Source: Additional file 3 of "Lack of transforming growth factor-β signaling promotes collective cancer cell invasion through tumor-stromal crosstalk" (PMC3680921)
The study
The authors graft mouse mammary carcinoma cells, with or without the type II TGF-β receptor (TβRII), onto the chorioallantoic membrane of living chicken embryos kept outside the shell, alone or mixed with mouse mammary fibroblasts, and film the tumours by intravital fluorescence microscopy.

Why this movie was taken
It is the representative film of the receptor-knockout condition; a companion movie shows the control with intact receptor. The carcinoma cells (MMTV-PyVmT, TβRII knockout) carry enhanced GFP and were grafted together with fibroblasts at a 2.5:1 ratio. Only the carcinoma cell channel is shown, as a single greyscale panel in which brighter means more GFP signal; the fibroblasts are present but not displayed. The label reads "KO + #2SKOF (Egg 18 4-26-09)"; "#2SKOF" is probably the fibroblast line, but the paper does not explain it. The printed clock runs from 0.0 to 21.5 hr over 44 frames, about 30 min per frame. No scale bar is visible.

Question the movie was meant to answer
Do carcinoma cells lacking TβRII, grafted with fibroblasts, move relative to the tumour edge, and if so, in what manner?

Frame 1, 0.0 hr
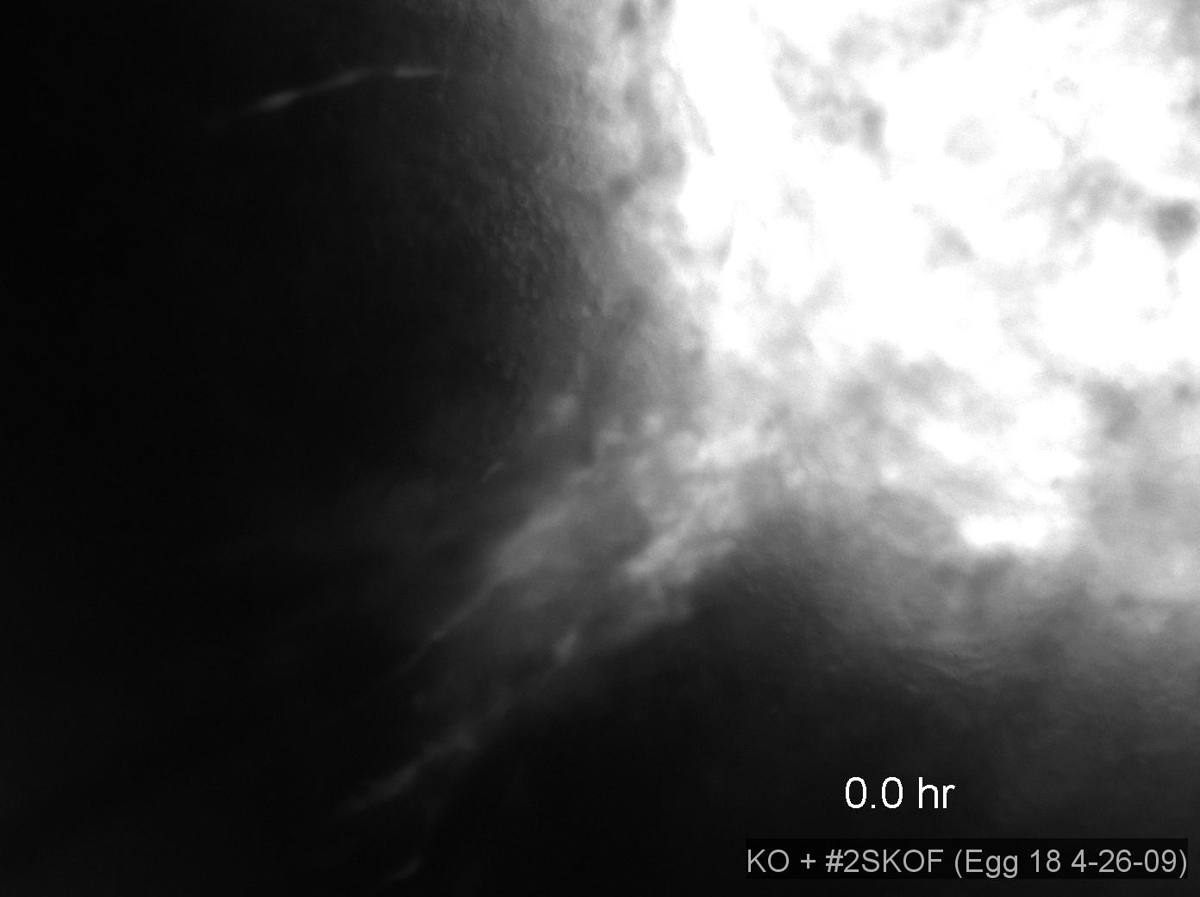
Mammary carcinoma cells driven by polyoma middle T have formed a tumour on the chick chorioallantoic membrane, a thin sheet of epithelium and collagen-rich, heavily vascularised stroma that keeps the graft supplied with blood. These cells lack TβRII, so they cannot signal through TGF-β receptors themselves, but the ligand can still act on any neighbours that keep the receptor, and the knockout cells still receive stromal signals. In other carcinomas, TGF-β tends to favour single-cell, mesenchymal-like movement, whereas cells that keep their junctions can advance as cohesive strands, sometimes behind fibroblasts that remodel the matrix. The film asks whether these cells leave the tumour edge and whether they go singly or together.

At the start, the carcinoma cells are already unevenly arranged: EGFP saturates over the dense mass, while a broad, dimmer tract of aligned streaks projects from one corner into the membrane. That suggests grouped outgrowth before filming, though blur hides cell borders and junctions. Dark patches in the mass could be vessels, fibroblasts or unlabelled tissue. Farther out, a thin beaded strand lies apart from the tumour, probably a few elongated cells in file along a vessel or fibre. Whether any of these cells are moving cannot be judged from one frame.

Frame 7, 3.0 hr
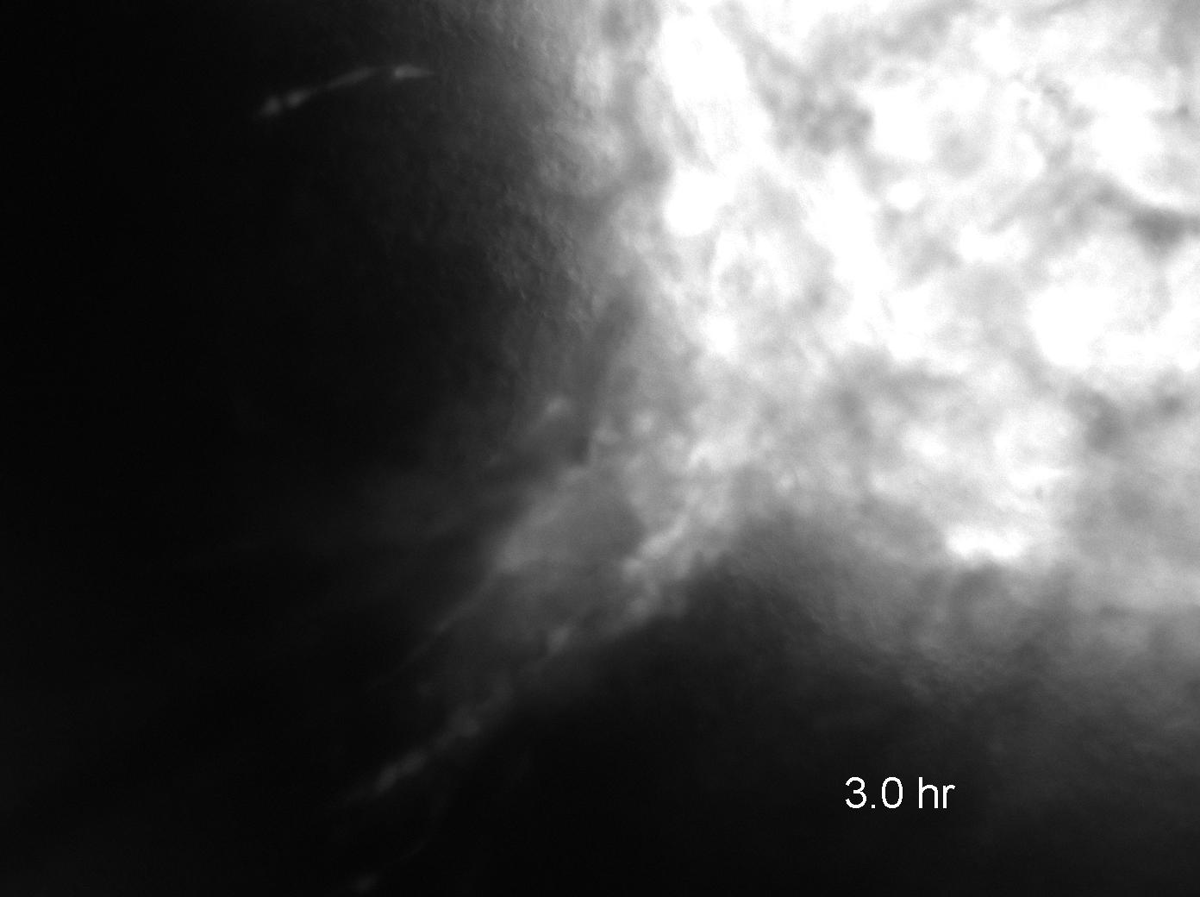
The carcinoma cells beyond the tumour edge are proliferating as well as moving. In the detached strand, the outermost cell shortens from a spindle into a smooth, bright ball by 2.5 hr, and by 3.0 hr two similar, smaller bodies lie there in line along the former long axis. That is the shape sequence and pace of mitotic rounding and division, as expected with polyoma middle T driving growth. There is no nuclear label, but a dying cell would more likely break into uneven fragments. In collagen gels, too, the long axis of an elongated tumour cell predicts its division axis [PMC4872764]. The other strand cells hold their positions, so it is not travelling as a unit.

In the corner tract, the cells remain aligned and joined to the mass, and those along one flank now form a narrower, beaded line. The farthest visible cell, ahead of that line, moves outward by more than one cell diameter, probably crawling along matrix or a fibroblast-made path. Landmarks in the nearby tumour margin shift outward by about half a cell diameter, mostly in the first 1.5 hr, which could be growth or the graft relaxing. The mass looks dimmer, but its brightness fluctuates, so this does not show cell loss.

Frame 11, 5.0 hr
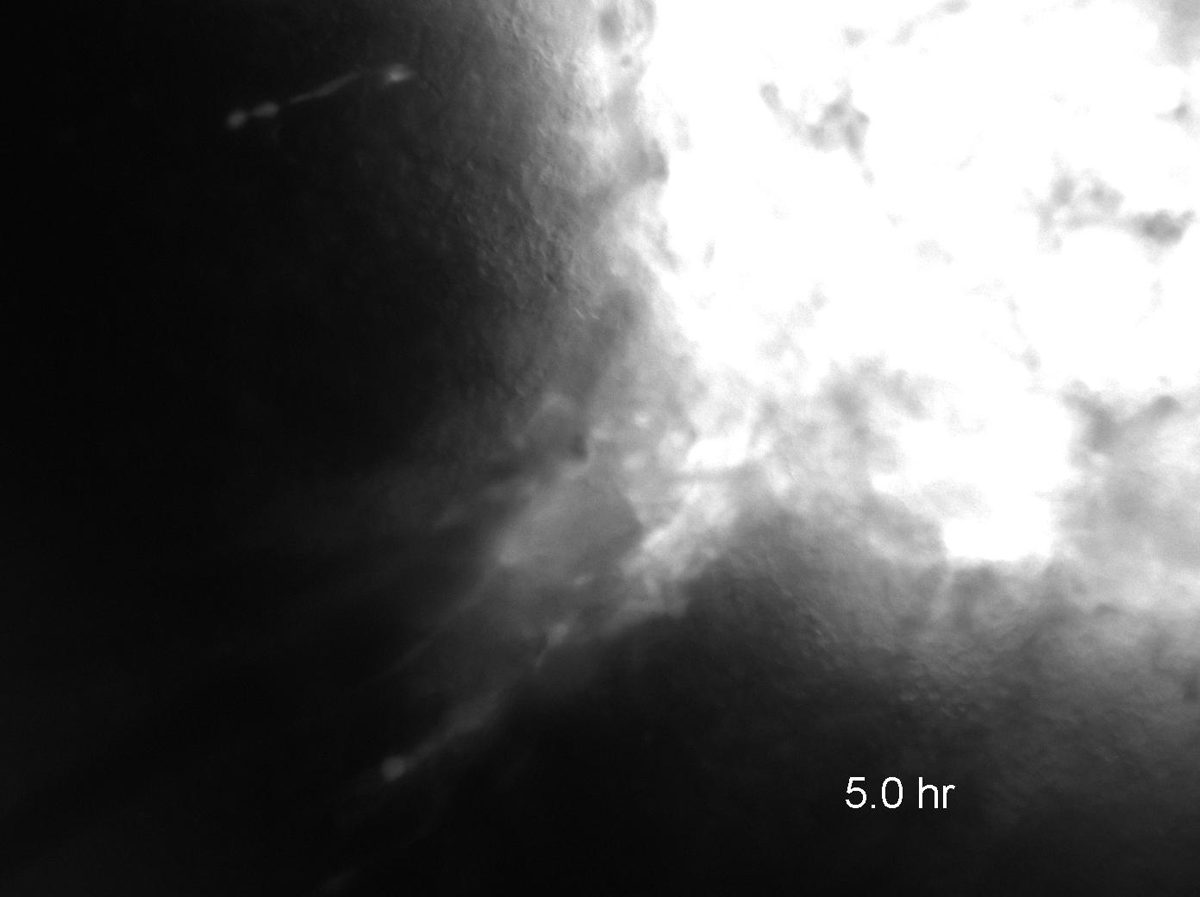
The two daughters of the strand's outermost cell move apart and then regain contact. At 3.5-4.0 hr a wide gap separates them: the outer daughter has moved away from the tumour while the inner one stays against the next cell in the strand. By 4.5 hr the inner daughter catches up along the same line, and by 5.0 hr the pair lies as two linked beads, the outer one about one and a half rounded-cell diameters beyond where it formed. Division and crawling together therefore lengthen this file, probably along a shared fibre or vessel. The innermost cell of the strand, meanwhile, contracts from a spindle into a compact, bright body without dividing.

In the corner tract, the cell at the tip of the beaded line draws in and becomes a bright, smooth ball by 5.0 hr, still trailing a streak toward the mass. It is probably entering mitosis, although loss of its front adhesion could look similar. The farthest cell continues outward to the limit of the field by about 4.0 hr and then stalls. The margin moves little in this interval; the mass saturates more widely, which is no evidence of growth.

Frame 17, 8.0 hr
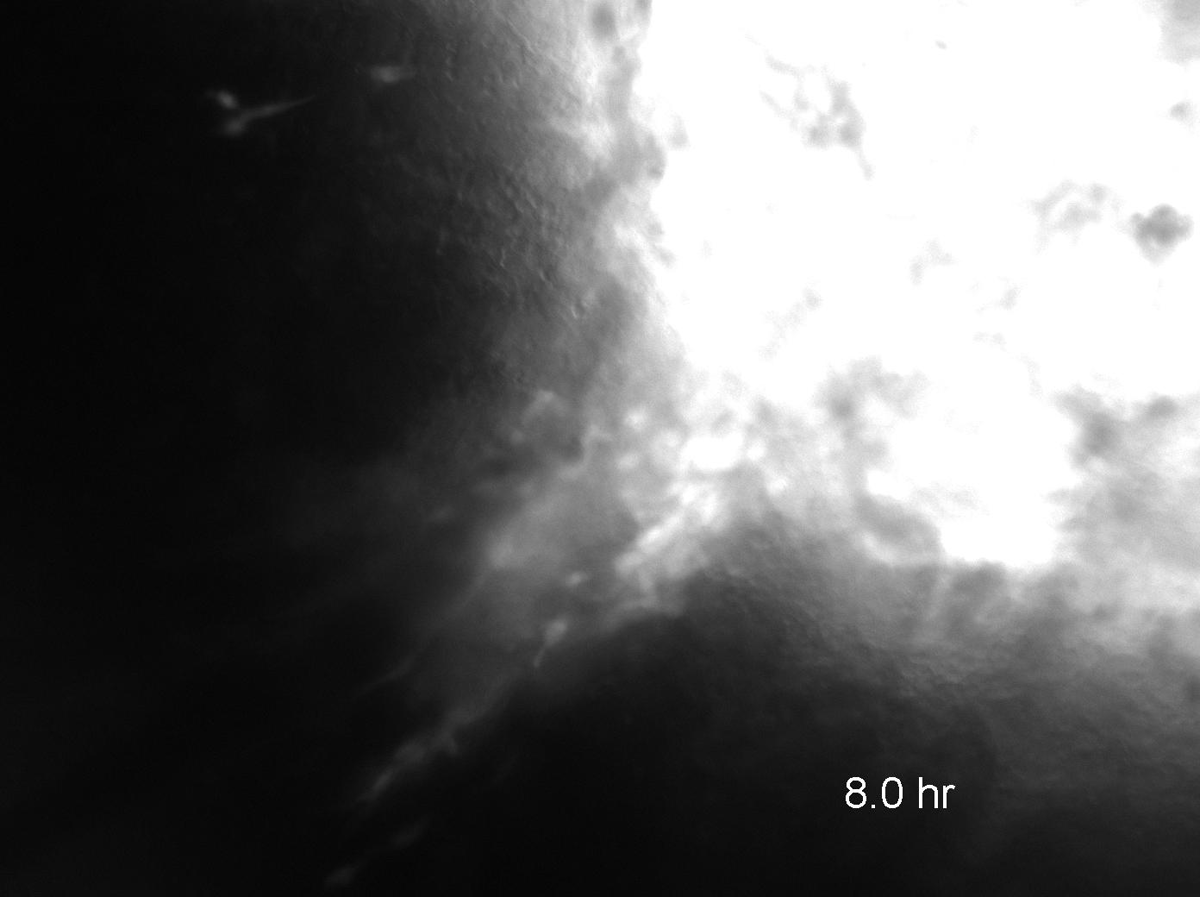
The rounded tip cell of the corner tract divides. The ball seen at 5.0 hr becomes two touching round bodies at 5.5 hr, which separate by 6.0-6.5 hr; the outer one then tapers, re-elongates and creeps outward as the new leading cell, while the other flattens against the tract behind it. Cell division thus adds a follower at the front of the file. Ahead of them, a long, curved streak joins the farthest cell to the tract and resolves into two elongated bodies by 7.5-8.0 hr. Neither body rounded first, so a second cell following along the same curved path is more likely than a division.

In the detached strand, the two daughters of the earlier division slide past one another. They merge into a single outline by 5.5 hr, fork from about 6.0-6.5 hr, and by 7.0 hr lie side by side at the outer end of the middle spindle cell, one of them touching it. The innermost cell sends a fine, branched process outward at 5.5-7.0 hr and then withdraws it, leaving a gap to the middle cell. Contacts here look loose. The margin shifts outward only slightly.

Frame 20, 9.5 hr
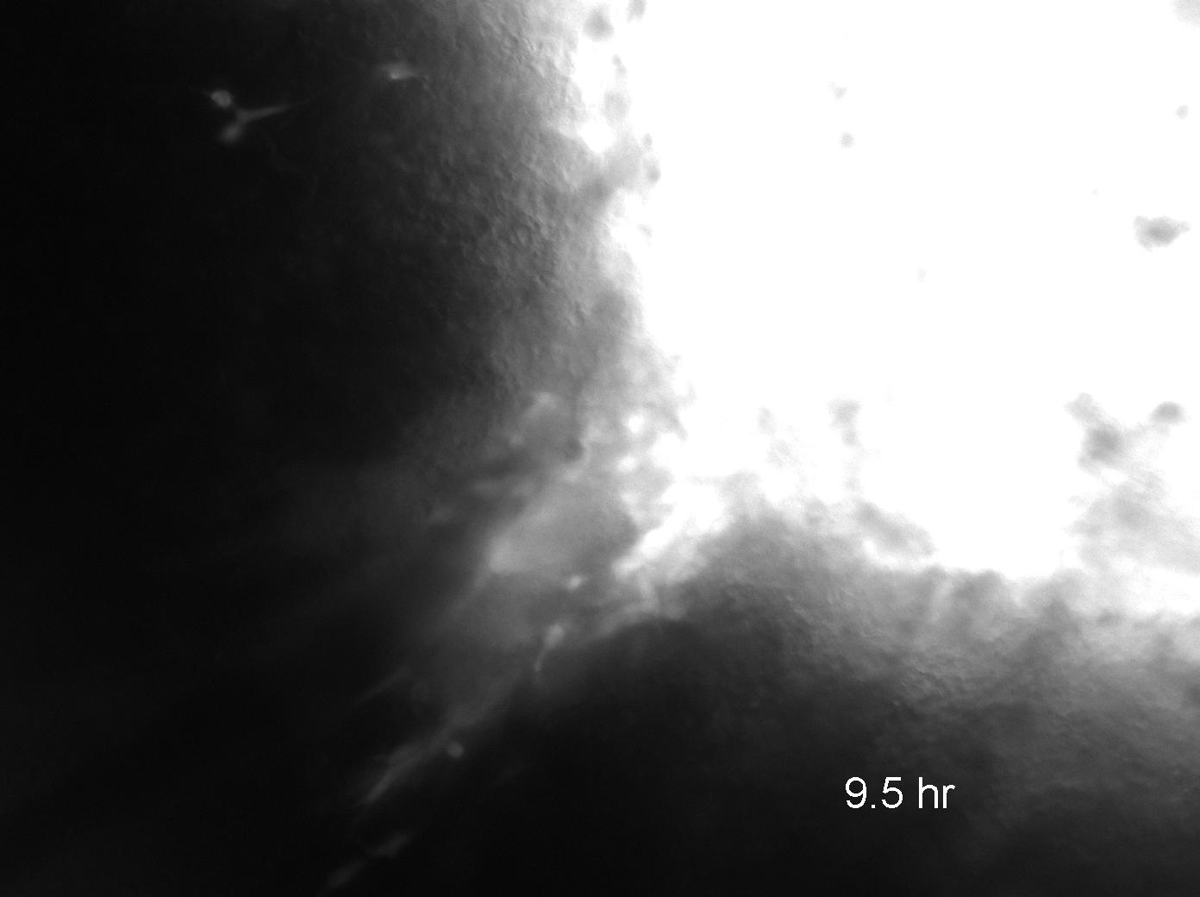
The carcinoma cells outside the tumour keep remodelling their contacts while staying near the same tracks. In the detached strand, one daughter of the early division stays compact and rounds into a sharper ball with a fine process pointing away from the tumour. Its sister presses against the outer end of the middle spindle cell, so the two together form a Y shape, with the middle cell's long arm still reaching toward the tumour. Touching cells are likely, although overlap in depth could mimic contact.

In the corner tract, a side bud on the line behind the leading spindle draws clear of its neighbours and becomes a small ball by 9.0-9.5 hr. It is probably a cell losing its grip, dying or entering mitosis; no division is visible. Beyond the leading spindle, the inner of the two farthest cells creeps outward and nearly closes the gap to the one ahead, supporting follow-the-leader movement along a shared path.

The dim patches in the mass shrink over this interval, but spreading EGFP saturation can explain this, and margin landmarks move outward by only a small fraction of a cell diameter.

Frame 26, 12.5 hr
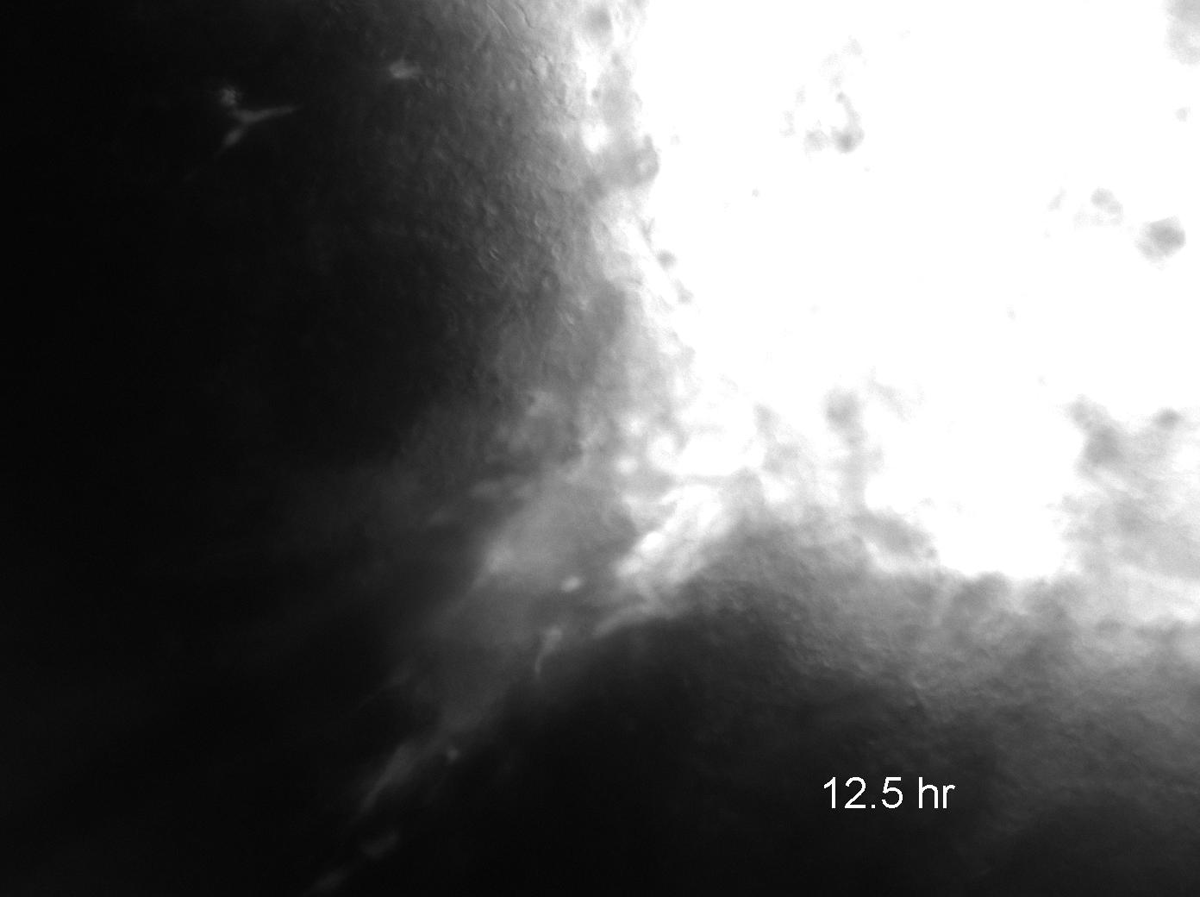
The strand cells that share the Y shape now pull partly apart. The lower daughter draws its blunt body into a spindle tapering away from the tumour by 10.0-11.0 hr, and only a dim, narrow bridge links it to the middle cell through about 12.0 hr, before their bodies draw close again at 12.5 hr. The middle cell keeps its tumour-facing arm and hardly moves, so each cell seems to pull from its own adhesions. The other daughter, the ball beside them, breaks up from a smooth body into a ragged cluster with fine radiating processes by 11.0-12.5 hr. Its neighbours keep their sharpness, so this is more than a focus change; a cell shrinking or dying and leaving retraction fibres is probable. It forms no two clear daughters.

In the corner tract, the leading spindle stays nearly put and the small ball behind it persists, slightly smaller and undivided. The two farthest cells creep slightly outward, the front one more, so the gap between them reopens. They probably follow the same path but with only loose or intermittent contact.

The dim patches in the mass repeatedly reappear and vanish as saturation changes, so they do not record filling-in. The margin does not measurably advance here.

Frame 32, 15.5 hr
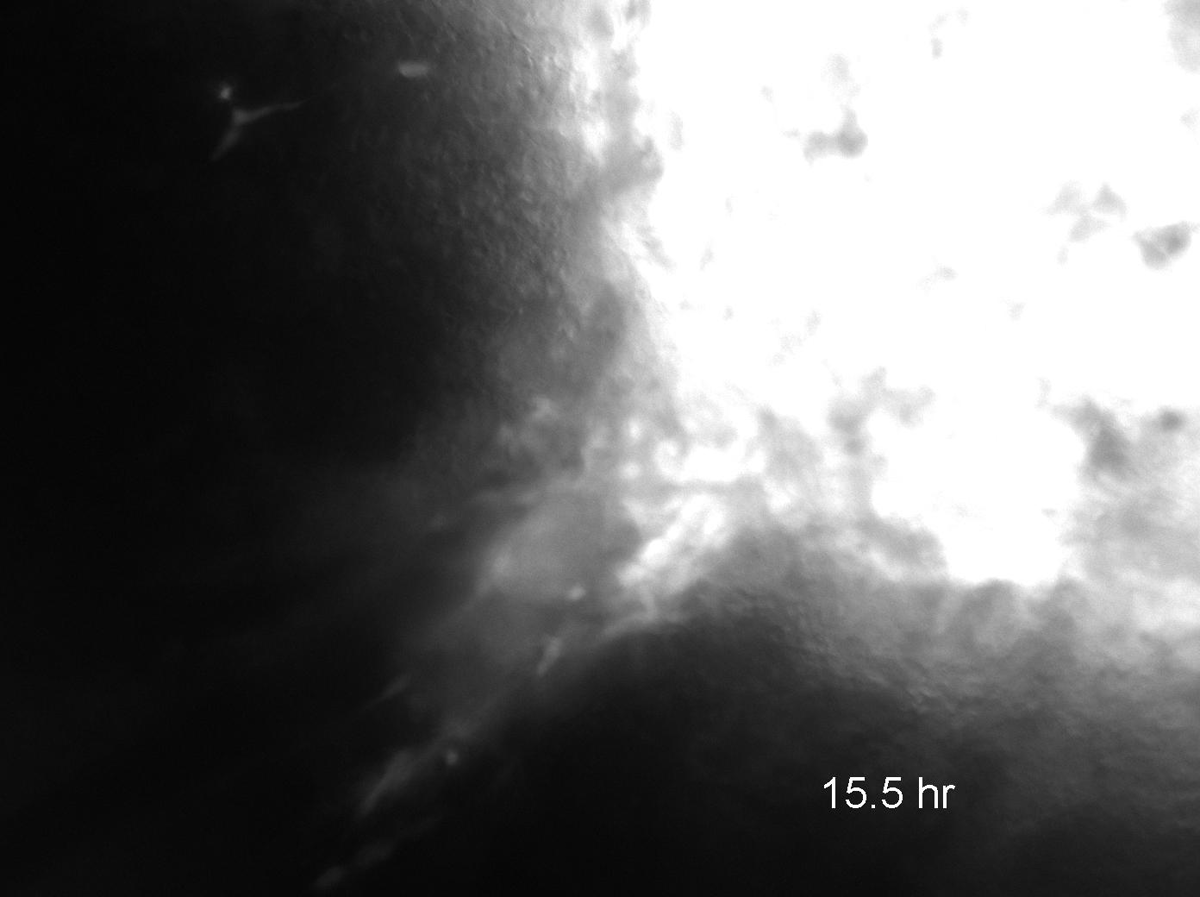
The carcinoma cells outside the tumour reshape in place, and the farthest ones close ranks again. In the detached strand, the middle cell and the lower daughter press together so that their junction thickens and the boundary between them is lost; each keeps its own arm, one toward the tumour and one away, with little movement of the pair. The innermost cell draws its irregular outline into a compact block and shifts toward the tumour by about half a cell diameter, so motion here is not consistently outward.

The ragged ball beside that pair condenses into a smaller, brighter core with a halo of fine processes. Shrinkage, condensation and no daughters about six hours after it rounded fit a dying cell better than mitosis, although without a death marker this remains a guess. The small ball behind the corner tract's leading spindle also stays round and undivided, and could be weakly attached, arrested or dying.

At the far end, the inner cell lengthens outward while the front one barely advances, nearly closing their gap, and a faint elongated body becomes visible behind them on the same line. This supports stop-and-go movement along a shared path. The margin does not advance.

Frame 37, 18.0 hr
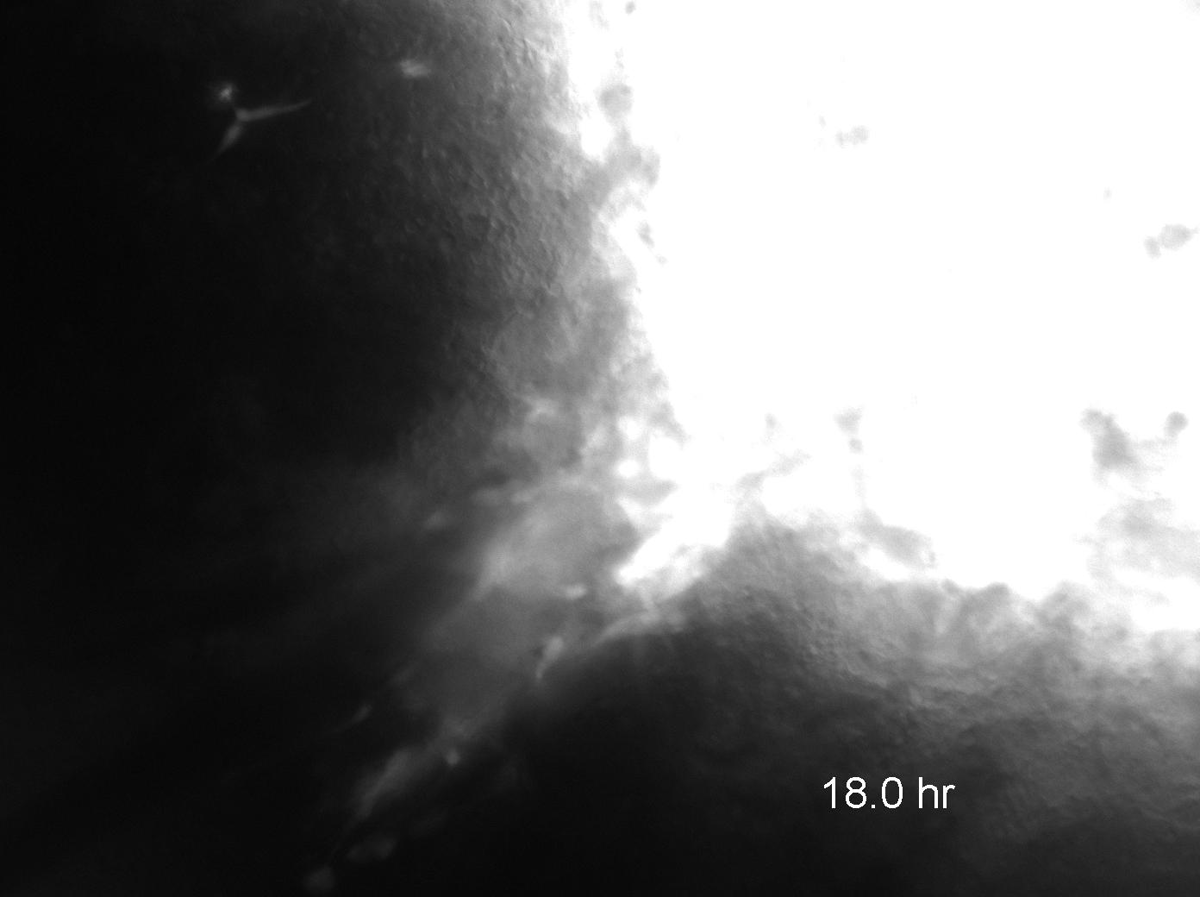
Carcinoma cells along both sides of the corner tract round up, and at least one divides. On the flank opposite the beaded line, an aligned spindle contracts at 16.0 hr, becomes a bright ball at 16.5 hr and is two bodies in line at 17.0 hr. These then move apart to more than two cell diameters, one outward and one back toward the mass; the thin spindle farther out at 18.0 hr is the outward daughter. At the far end of the beaded side, the inner cell rounds by 17.0 hr and shows two unequal lobes at 17.5-18.0 hr, a probable division, while the front cell rounds slightly farther out and the gap between them reopens. Proliferation thus accounts for some of the shape changes along these paths and can lengthen a file without long-distance crawling. The leading spindle also extends a thin process toward the front cell.

In the detached strand, the middle cell lengthens its tumour-facing arm and a constriction reappears between it and the lower daughter, again showing two cells in contact. The innermost cell becomes ragged but stays in place. The condensed ball beside them and the ball behind the leading spindle persist undivided.

The main margin changes little; patches in the mass still follow EGFP saturation.

